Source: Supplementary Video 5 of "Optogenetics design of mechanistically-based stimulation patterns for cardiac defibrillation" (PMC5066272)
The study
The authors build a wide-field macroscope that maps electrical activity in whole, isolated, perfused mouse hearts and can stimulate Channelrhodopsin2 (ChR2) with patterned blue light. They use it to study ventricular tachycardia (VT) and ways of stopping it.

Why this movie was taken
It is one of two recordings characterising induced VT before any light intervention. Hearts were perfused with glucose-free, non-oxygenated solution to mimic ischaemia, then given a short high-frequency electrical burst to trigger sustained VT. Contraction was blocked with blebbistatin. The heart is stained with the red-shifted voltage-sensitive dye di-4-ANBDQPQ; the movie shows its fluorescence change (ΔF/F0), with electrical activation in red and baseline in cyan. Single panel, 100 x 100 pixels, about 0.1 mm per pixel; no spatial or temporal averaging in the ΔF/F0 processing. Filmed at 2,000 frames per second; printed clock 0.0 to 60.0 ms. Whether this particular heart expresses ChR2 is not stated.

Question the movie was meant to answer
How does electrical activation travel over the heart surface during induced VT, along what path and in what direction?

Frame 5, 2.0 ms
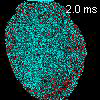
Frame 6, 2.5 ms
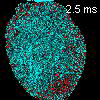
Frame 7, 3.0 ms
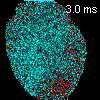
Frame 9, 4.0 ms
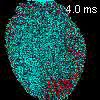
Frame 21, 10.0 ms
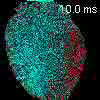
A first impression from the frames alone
The first wall lights up at a second site too early for surface conduction from the apical patch. Seen: by 5-6.5 ms dense activated points form at mid-wall, several millimetres basal of the first patch, while the muscle between them fills in later, by about 8-10 ms. Known: paced mouse ventricle conducts at a few tenths of a millimetre per ms, so the first patch could not reach this site along the surface in about 3 ms. Inference: the wave probably arrives broadside around the rim from the unseen face, breaks through from deeper muscle, or is carried by Purkinje fibres. The 'climb up the first wall' may therefore be partly an apparent path made by staggered breakthroughs.

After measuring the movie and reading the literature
Circling heart wave surfaces ahead of itself
In the one beat filmed of a racing mouse heart, a patch half-way up the side wall switches on 1-3 ms after the tip and before the muscle between them, so part of the wave may take a hidden deeper route instead of simply climbing the surface.

Does activation during this tachycardia simply climb the wall at the right of the view? In the one beat filmed (1 of 1, one heart), it does not. Whether that recurs, and its cause, are untested: cycle averaging, depth-resolved recording and Purkinje removal are impossible here, and the one other tachycardia movie shows no such island.

What is seen. The wave can be followed down the left wall, across the lower left and apex, and into the right apical wall, so the rotation claimed by the authors is there. While the front is still apical, a separate island appears half-way up the right wall at 2-3 ms, about 3.4 mm away. It reaches 44 units by 3.0 ms and 86 by 6.0 ms, while the muscle between stays near 12 or below at the times quoted and fills at about 8-9 ms. Half-rise times going up the wall are 1.9, 8.4, 4.2 and 8.5 ms. Quiet frames gave no spot as prominent. A detector run identically on five movies finds the island in nine consecutive windows, and no activation-phase island in the other four. It does find another detached spot here, at the upper-left base at 13-17 ms, which I cannot explain. Compression blurs later frames but not the island's onset.

The timing argument holds: apical pacing in another heart recording covers a similar distance smoothly in about 6.5 ms, in line with the paper's ~0.5 m/s. The island lags by only 1-2.3 ms.

What is inferred. Arrival round the rim is disfavoured, because the island starts inside the rim and the rim lights near 6 ms. Emergence from deeper layers fits best, at about 58%; a related near-infrared dye in rabbit does sense deep muscle. Muscle and Purkinje routes cannot be told apart. Against this, island and gap peak within about 1 ms of each other, so a slow ischaemic gap beside fast unseen conduction remains possible.

In the source paper, the passages read describe one circuit and no second site. Fig. 2c's first panel plots both patches with a paler gap, probably from this same beat. The coarse isochrone map shows a smooth sequence, which leans against a separate early site but cannot resolve 3-4 ms. Fig. S2 has no trace at the site.

Lateral-wall breakthroughs are known in normal mouse hearts. What is left as new is one breakthrough ahead of the surface front in one tachycardia beat. The authors' longer recordings (Fig. 2e), averaged over cycles with one region at mid-wall and one in the gap, would settle recurrence.

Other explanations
1. Purkinje carriage, a subtype of the deep route (about 18 of the 58%). For: apparent speed; mouse hearts sometimes break through above the apex. Against: nothing in the movie separates it from muscle.
2. Broadside arrival round the rim from the unseen face (about 13%), the reader's first option. For: one face seen; rim signal is weaker. Against: outer 0.4 mm of rim changes -10.7 +/- 5.3 while 0.8-2.0 mm inland rises 32-40 +/- 6 by 3.0-4.5 ms.
3. Fast or anisotropic surface conduction past a slow ischaemic patch (about 17%). For: hypoxic heart; late gap; similar peaks. Against: needs over 1 mm/ms by an unseen detour; no bridging signal at 2-4.5 ms.
4. Path through the dim centre (about 5%). Against: (60,50) has no clear lead; weak signals cannot be excluded.
5. Independent focus, noise or codec (about 7%). Noise and codec are disfavoured; a focus cannot be excluded from one beat.

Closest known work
Nearest, opened: PMC7957598, normal adult mouse left ventricle; in 30% of 10 hearts the first breakthrough is above the apex along the left margin, explained by Purkinje-myocyte junctions. Same: lateral-wall breakthrough in mouse. Left as new: a second site ahead of the surface front within an induced VT beat, in 1 beat.
PMC8490461 (opened): panoramic mouse mapping with breakthroughs at two places; not this VT.
PMC9939534 (opened): rat stretch-induced ectopics with sinus-like maps, taken as Purkinje involvement.
PMC4400155 (opened): near-infrared dye depth constant ~2.1 mm in rabbit.
PMC8081459 (not opened; abstract): human epicardial-endocardial VT reentry; same three-dimensional idea, clinical.
PMC6117584 (opened by keyword): same lab's later platform; no breakthrough found.

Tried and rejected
Random noise: disfavoured by the quiet-frame null and the same detector in five movies. Compression: island present before blur and in refreshed frame 13. Rim arrival: disfavoured. Hidden wave at 48-60 ms: rejected; it crosses the lower left and apex. Depth profile by 50% time alone was noisy, so frames 7-10 were compared with 1-4. A separate angular analysis gave the same order, 4.0, 8.0 and 5.0 ms at -50, -30 and 0 degrees. Repeat in a next cycle: movie too short.

